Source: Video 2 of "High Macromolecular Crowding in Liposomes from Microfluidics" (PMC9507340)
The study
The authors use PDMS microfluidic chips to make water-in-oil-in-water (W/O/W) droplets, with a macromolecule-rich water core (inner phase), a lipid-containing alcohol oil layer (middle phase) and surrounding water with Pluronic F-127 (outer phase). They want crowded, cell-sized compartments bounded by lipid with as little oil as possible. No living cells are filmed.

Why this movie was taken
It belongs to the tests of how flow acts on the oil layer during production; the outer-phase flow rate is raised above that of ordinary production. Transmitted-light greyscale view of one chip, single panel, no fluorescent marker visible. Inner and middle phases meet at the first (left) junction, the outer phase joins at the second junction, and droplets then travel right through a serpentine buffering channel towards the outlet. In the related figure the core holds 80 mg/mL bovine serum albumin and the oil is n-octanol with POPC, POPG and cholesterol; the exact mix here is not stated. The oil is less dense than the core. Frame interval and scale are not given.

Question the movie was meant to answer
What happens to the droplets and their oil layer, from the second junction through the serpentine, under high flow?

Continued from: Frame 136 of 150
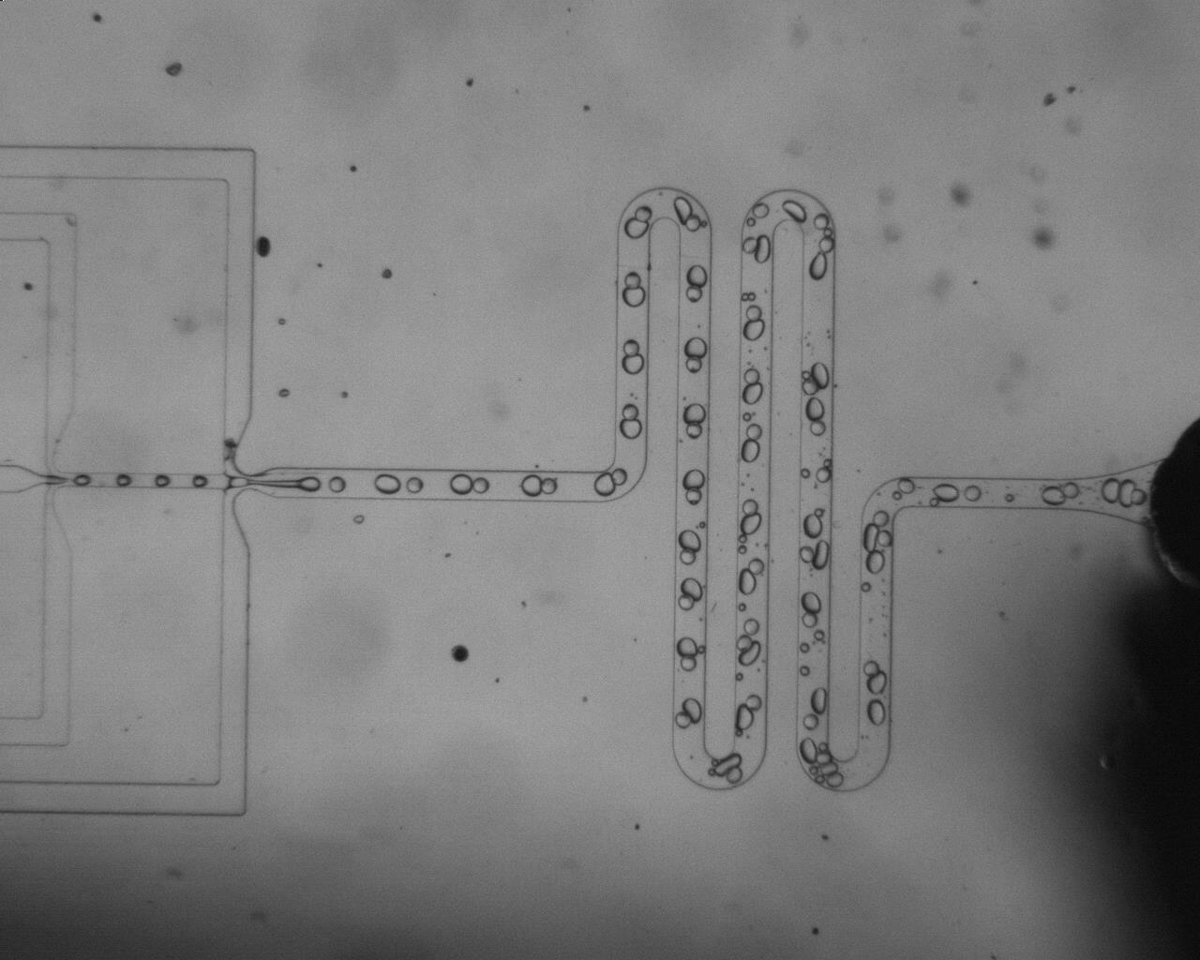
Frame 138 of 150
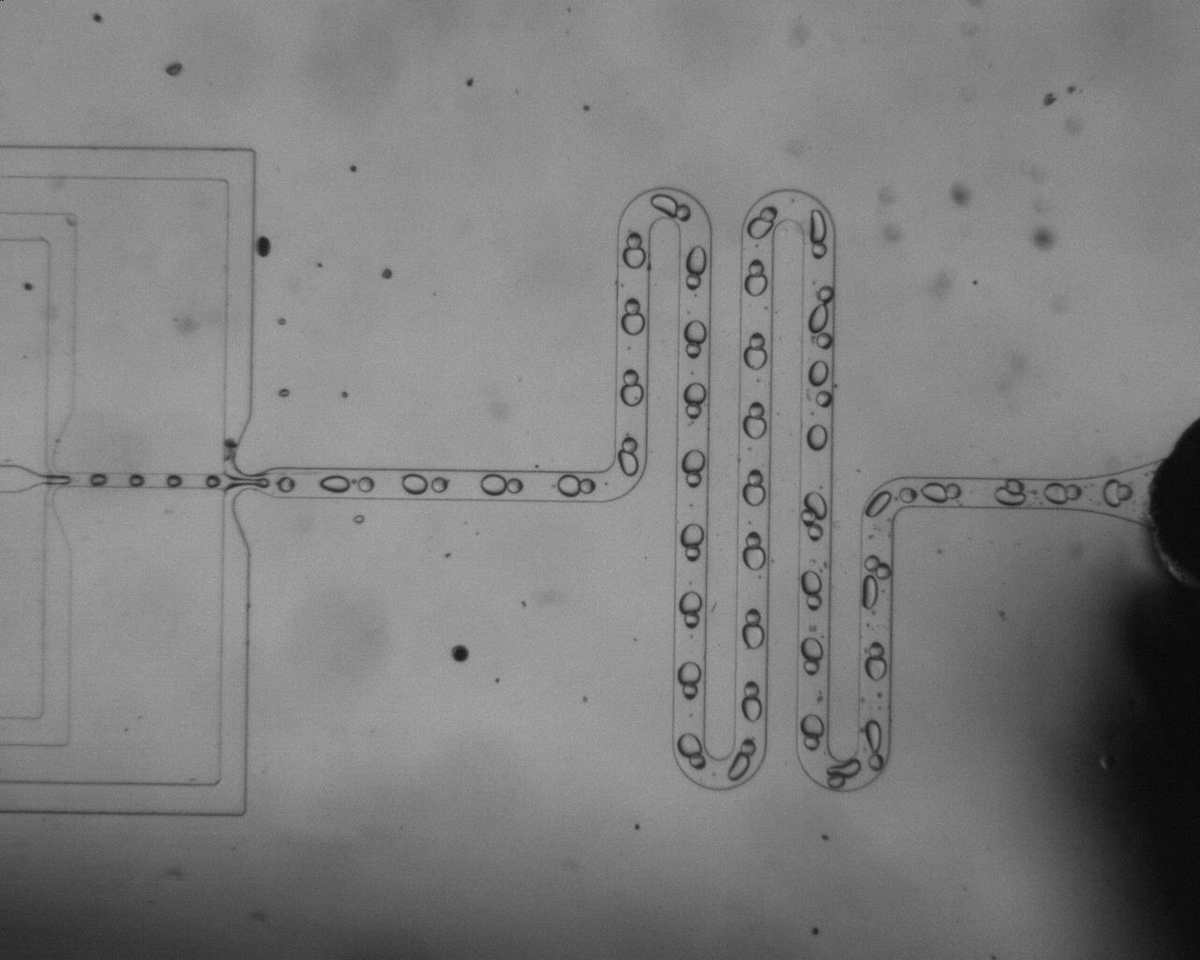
The second junction stays in its clean mode, and ordered production now refills the first three legs behind the last shedding bout. Satellites and crowded bodies retreat from the third leg into the fourth. A new core-sized body has emerged behind a detached bulb, repeating the pairing sequence seen earlier, and a tiny droplet lies between that bulb and the core ahead. It is probably a remnant of the broken oil link, which would place the source of the fine fragments at birth.

The fourth leg shows how pairs can still fail. Near its middle, a lone larger body follows a group in which one larger body touches two smaller ones, suggesting that a core-sized partner was lost or exchanged. Few full satellites lie nearby, so satellites may not be needed at that moment to keep pairs apart, although earlier ones may have moved on. Regular pairs just ahead show that the disruption is local, consistent with flow-held contacts.

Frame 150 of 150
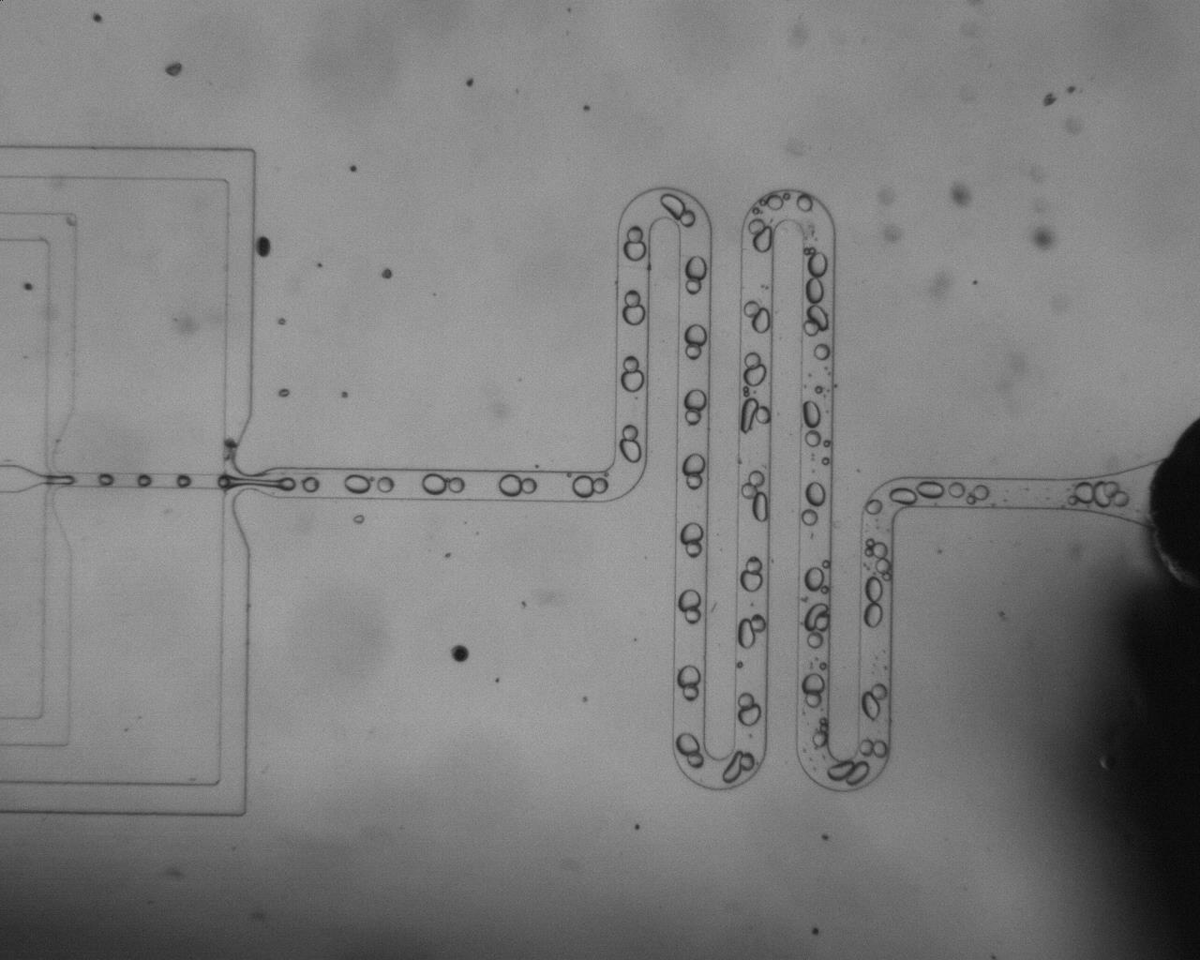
The second junction runs through three more shedding bouts, each followed by recovery, and ends the movie in its clean mode. They complete a strikingly regular series: 34 bouts across the movie, one every 4.3 frames, always four or five frames apart. Production has therefore settled into a sustained oscillation, not a uniform output and not random breakdown. Its cause is not shown, but because the cores upstream swell and shrink on the same beat, uneven supply of the core or oil stream is the likeliest source.

At the junction, a core waits at the neck while the oil bulb ahead remains tied to a long thread, just behind a freed core-sized body, consistent with oil being fed between core releases. Clean pairs fill the first two legs, but older output is uneven from the third leg onward. Large bodies stack closely in the fourth leg, and the exit channel holds a nearly empty stretch before another cluster.

High flow therefore probably pulls much of the oil off the cores at birth, packaging it as companion bodies and, intermittently, satellites. Transit redistributes these products without removing the oil. The core-sized bodies of clean doublets keep a dark leading crescent that may be leftover oil, but without a label I cannot tell whether they retain a thin oil layer or a continuous lipid boundary.

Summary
The chip builds cell-sized compartments by wrapping water cores, rich in macromolecules, in lipid-carrying oil, then releasing them into outer water with Pluronic. At the second junction the fast outer water draws the oil into a thread and core and oil probably part. A core-sized body is freed first, and a larger, probably oil-rich bulb forms behind it. Frame 99 shows a detached, tailed bulb between two core-sized bodies, so each oil body is probably fed in between core releases. The bulb closes on the core ahead along the straight channel, making a doublet.

Production oscillates between clean doublets (frames 67, 99, 150) and satellite shedding (frames 48, 126), with 34 bouts, one every 4.3 frames. During shedding, upstream cores are about 12% larger in outline and 5% closer together, and the oil-rich partners about 12% smaller. Satellites trail along one wall, and older output bunches into clusters and lone bodies. The output never becomes uniform.

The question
The movie answers partly. High outer flow deforms the oil into a thread at the second junction and probably pulls much of it off the cores there, before the serpentine (frames 99, 126, 150). In the companion movie of a similar chip, at settings not given, each core instead stays inside its oil drop through the serpentine, with no satellites. The products here are core-sized bodies, larger companions and, intermittently, satellites made at the same site (frames 48, 126). Transit rearranges them: doublets can survive almost the whole serpentine (frame 99), or bunch and lose partners (frame 150). Oil is therefore displaced but stays in the stream.

Without a label, the movie cannot prove which partner is oil, how much oil stays on the cores, or whether their lipid boundary is continuous.

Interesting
1. Shedding recurs on a fixed beat, with graded onset and end (frames 126, 133), and the cores change in step before the outer water meets them. A pulsing core or oil supply, as stepper-driven syringe pumps can give (PMC7231304), might drive it; back-pressure could also reach upstream. I am confident of the beat, not the cause. Recording pressure in all three lines while changing syringe size or pump type would test this.

2. Core-sized bodies of clean doublets carry a dark leading crescent, which pales in triplets (frames 25, 48). If it is residual oil, the untidy shedding mode may strip cores more fully than the orderly one. I am moderately sure of the difference and unsure of its meaning, since optics could contribute. Labelled oil, lipid and albumin, plus a membrane-pore leakage assay on cores from each mode, would test it.

3. Doublets persist with the smaller partner usually leading, yet some come apart (frames 103, 138). Faster large bodies pushing slower cores could hold pairs without strong lipid adhesion. I am moderately sure. Stopping the flow would show whether pairs separate, and varying lipid or Pluronic would test adhesion.

